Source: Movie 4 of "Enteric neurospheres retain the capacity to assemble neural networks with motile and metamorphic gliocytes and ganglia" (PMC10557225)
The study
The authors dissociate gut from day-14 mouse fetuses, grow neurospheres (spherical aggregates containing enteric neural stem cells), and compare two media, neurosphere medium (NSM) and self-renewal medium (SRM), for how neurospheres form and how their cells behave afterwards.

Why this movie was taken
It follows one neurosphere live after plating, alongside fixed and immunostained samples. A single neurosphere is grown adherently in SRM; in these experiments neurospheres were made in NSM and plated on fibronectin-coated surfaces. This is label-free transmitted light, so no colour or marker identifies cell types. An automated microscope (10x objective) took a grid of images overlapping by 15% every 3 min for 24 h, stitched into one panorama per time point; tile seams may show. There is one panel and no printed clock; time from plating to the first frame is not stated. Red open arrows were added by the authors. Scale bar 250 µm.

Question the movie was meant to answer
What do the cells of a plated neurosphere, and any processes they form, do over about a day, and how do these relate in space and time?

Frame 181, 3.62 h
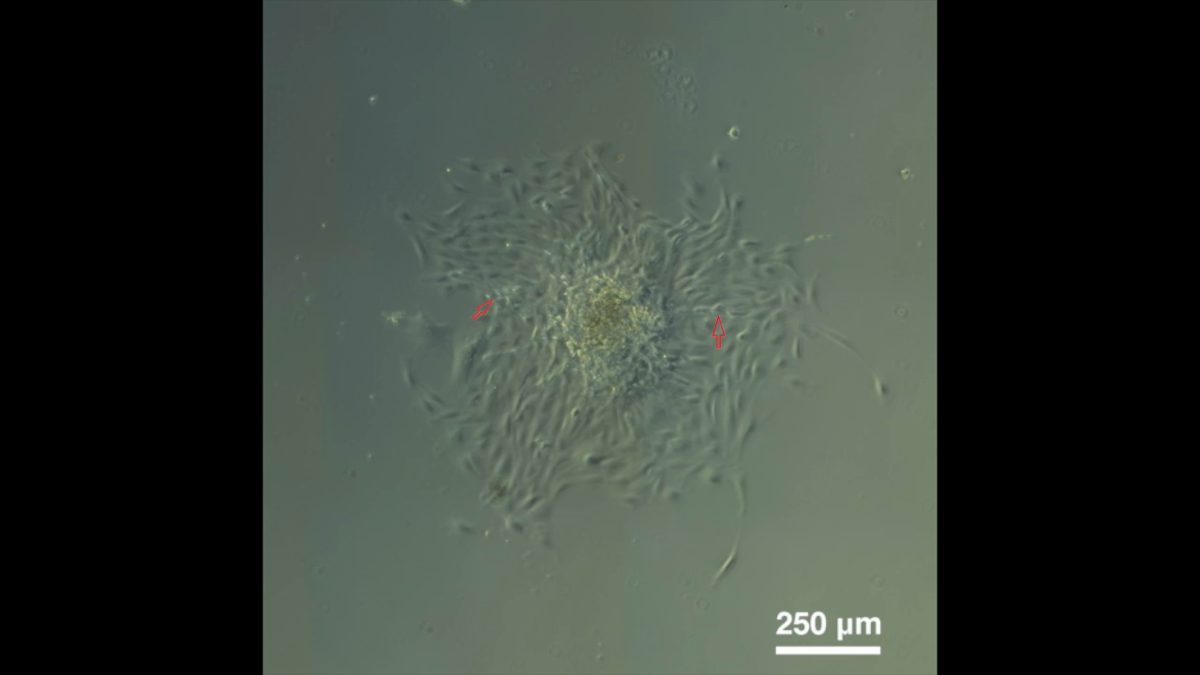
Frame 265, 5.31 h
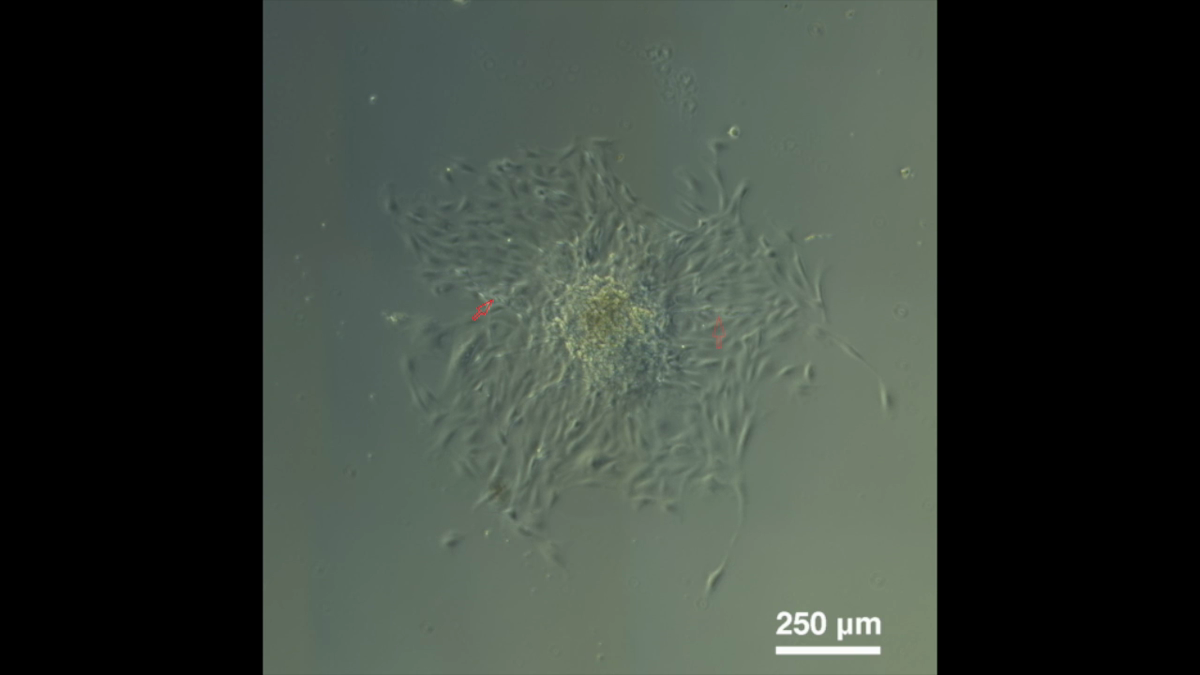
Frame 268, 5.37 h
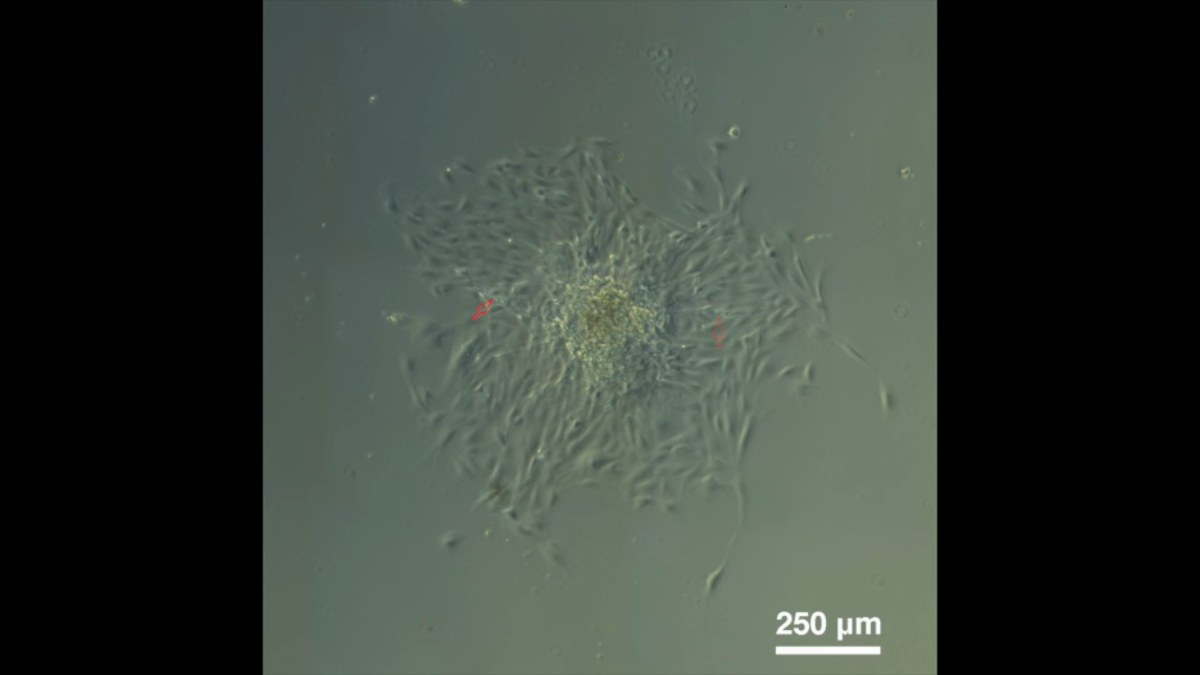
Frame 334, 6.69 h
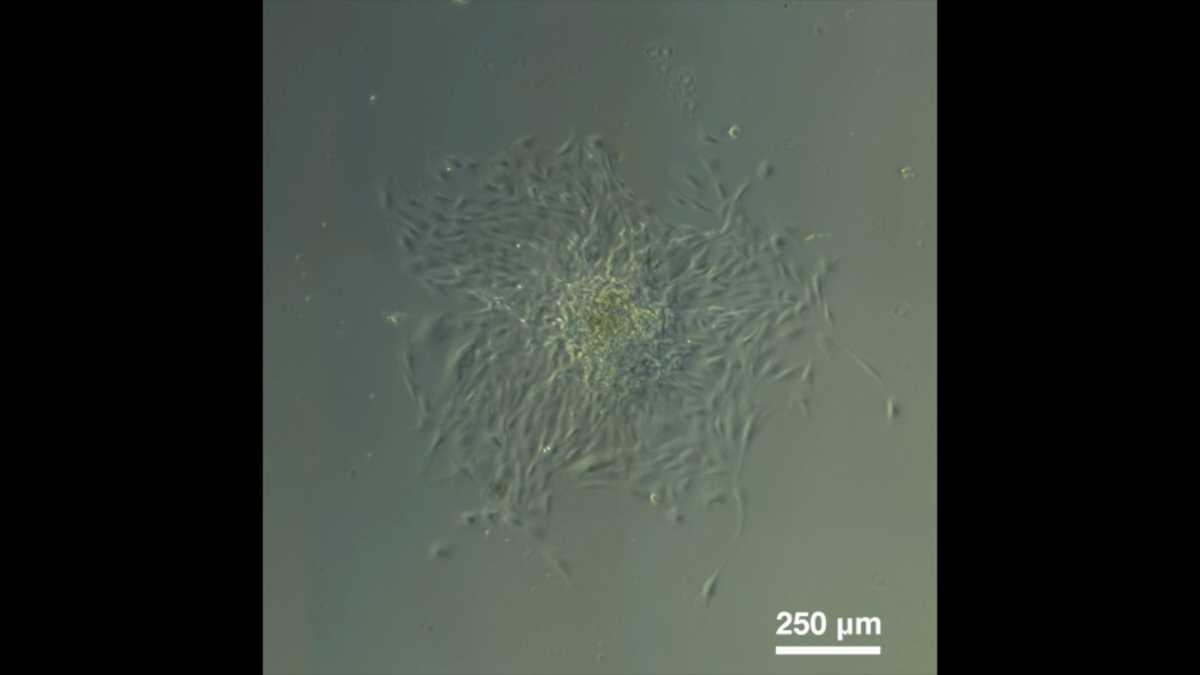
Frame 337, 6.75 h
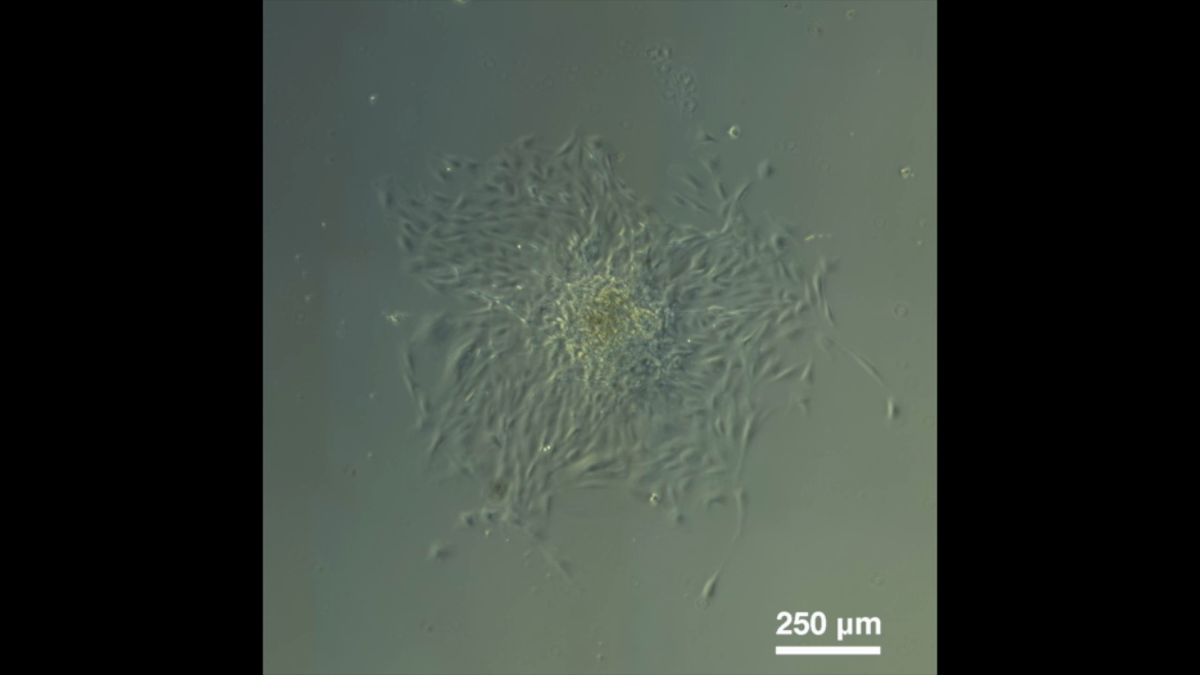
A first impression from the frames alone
Three small-cell groups on different flanks move outward by nearly the same proportion, as if partly carried by the expanding flat sheet. Seen: using successive arrow positions as rough proxies, each group's distance from the core centre rises about 1.7-1.8-fold over the day. The sheet itself widens about 1.6-fold (nearly 0.9 to roughly 1.4 mm). Inference: inner groups scaling in proportion to the rim, in three directions, is what cargo riding on a stretching cell layer would do. Independent neuronal migration or neurite growth would not be expected to match so well. The small cells may therefore combine passive conveyance with intermittent crawling of their own. Caveats: arrows only approximate cell positions, the groups move in bouts, and small bright dots in the upper sheet barely moved, which argues against simple conveyance unless they are stuck to the substrate.

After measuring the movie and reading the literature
Bright cells often lag the spreading sheet
The authors' arrows move outward in rough proportion to the spreading cell sheet, but on the three marked sides of this one neurosphere most tracked bright spots (35 of 44 short tracks) moved outward more slowly than the flat cells beside them, so they are not simply passengers.

What cannot be tested comes first: nothing is labelled, there is one neurosphere, no inert tracers and no depth view. 'Bright' and 'flat' below describe appearance, not cell type.

A plated neurosphere sends out a sheet of flat, spindle-shaped cells, with small bright cells and threads among them. The authors' arrows move outward 1.88-, 1.71- and 1.69-fold while the sheet's equivalent diameter grows 1.61-fold. The first reader proposed that the bright groups partly ride on the stretching sheet.

The numbers largely stand. Two of three final arrow ratios even match the median of virtual markers carried by the sheet from the same radius. But marker bands are wide, the middle arrows fit worse, and the sheet stretches from 1.28- to 1.89-fold depending on radius. The movie legend says the arrows mark neurite outgrowth, and on the right flank the last arrow points along a thread well beyond the bright cluster. That cluster moved about 1.13-fold in 12 h. Re-pointing was shown on that flank only.

The decisive test is whether bright cells move with their flat neighbours. Among automatically chosen, time- and radius-matched tracks, bright features were slower in 61 of 94, and in 35 of 44 on the three marked flanks (right 17/21, left 7/9, upper 11/14). Dark flat-cell features, as a control, were slower in 329 of 711. A flow comparison agrees: 5.0 versus 7.3 um/h, control zero. On the right between 7 and 12 h, a nearly still cluster (0.9 um/h) was passed by five of five flat cells tracked nearby, and kymographs show such overtaking by eye.

The lag is not general. It is absent on unmarked sides (26 of 50), beyond 370 um (16 of 30), and in the windows before about 8 h (13 of 28); 15 of 94 bright tracks were clearly faster. Tracks can repeat the same cell, so p values are optimistic, and left and upper are not significant alone. Small bright dots lag too.

So, on the marked flanks of this culture, simple carriage fails. Partial drag is not excluded, since bright cells still drift outward; own crawling would look alike. One tip cell moved at sheet speed (11.7 um/h), leaving open that sheets tow neurite tips, but that is one cell and no force was tested.

The paper says gliocytes lead neurites but gives no relative speeds in the passages read; Fig. 4 shows fixed stages, Fig. 5 another culture. Slower neurons than non-neuronal companions are known from fetal gut (PMC4101823). No other opened movie could repeat the test.

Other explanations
(a) Pure conveyance, bright groups riding the sheet unchanged: about 7%. For: 2 of 3 final arrow ratios match sheet markers; no lag early (13 of 28), at 370-480 um (16 of 30) or on unmarked sides (26 of 50). Against: 35 of 44 marked-flank tracks lag; right cluster nearly still for 5 h while five of five flat neighbours pass.
(b) Partial drag plus own crawling or tethering: overlaps the best explanation rather than excluding it; about 40% that some drag contributes. For: bright features still drift outward at about two thirds of flat speed. Against: nothing here separates drag from slow own crawling.
(c) Leading tip keeps pace with the sheet while bodies lag: about 10%. For: one right tip cell 11.7 um/h, frames 529-1041, versus about 10 um/h for sector flow. Against: n=1, minimum match score 0.62, crawling predicts the same.
(d) Tracking bias towards bright features: about 12%. Against: dark-feature controls near zero; kymographs show streaks overtaking by eye. For: bright debris and small dots also count as bright, and the control tests dark features, not moving bright ones.

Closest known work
PMC4101823 (opened in part), nearest: live enteric neural crest cells in fetal mouse gut; neurons slower than non-neuronal cells (43 versus 64 um/h), and crest cells lead neurites. Same: slower neuron-like cells among faster companions. Differs: labelled, intact gut, no sheet. What is left as new is only a local speed comparison in one unlabelled culture.
PMC10557225 (opened): same movie; glia lead neurites; no relative motion.
PMC4586178 (opened in part): nerve fibres and neurons on migrated astrocyte monolayers, without relative velocities in the passages read.
PMC4532915 (tension-driven axon assembly): search hit only, not opened.

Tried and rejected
Core from texture found the image border; replaced by a colour-based core. Flow run and first brightness test gave no output; rerun smaller. Kymograph ridge tracing jumped between cells; its positions are not used. Rounded-pixel tracker froze on slow features; replaced. In a check the left knots (frames 361-721) and left flat cells (361-601) were not time-matched and flat cells were hand-picked (minimum scores down to 0.36), so the automatic matched count of a check replaces them as main evidence. Upper hand tracks there were equivocal (4.6-4.8 versus flat 2.7-9.0 um/h). My earlier statement that the right cluster stayed at 321 um from 1.2 h on is withdrawn for frames 61-349. Searches for passive carriage found no direct match.

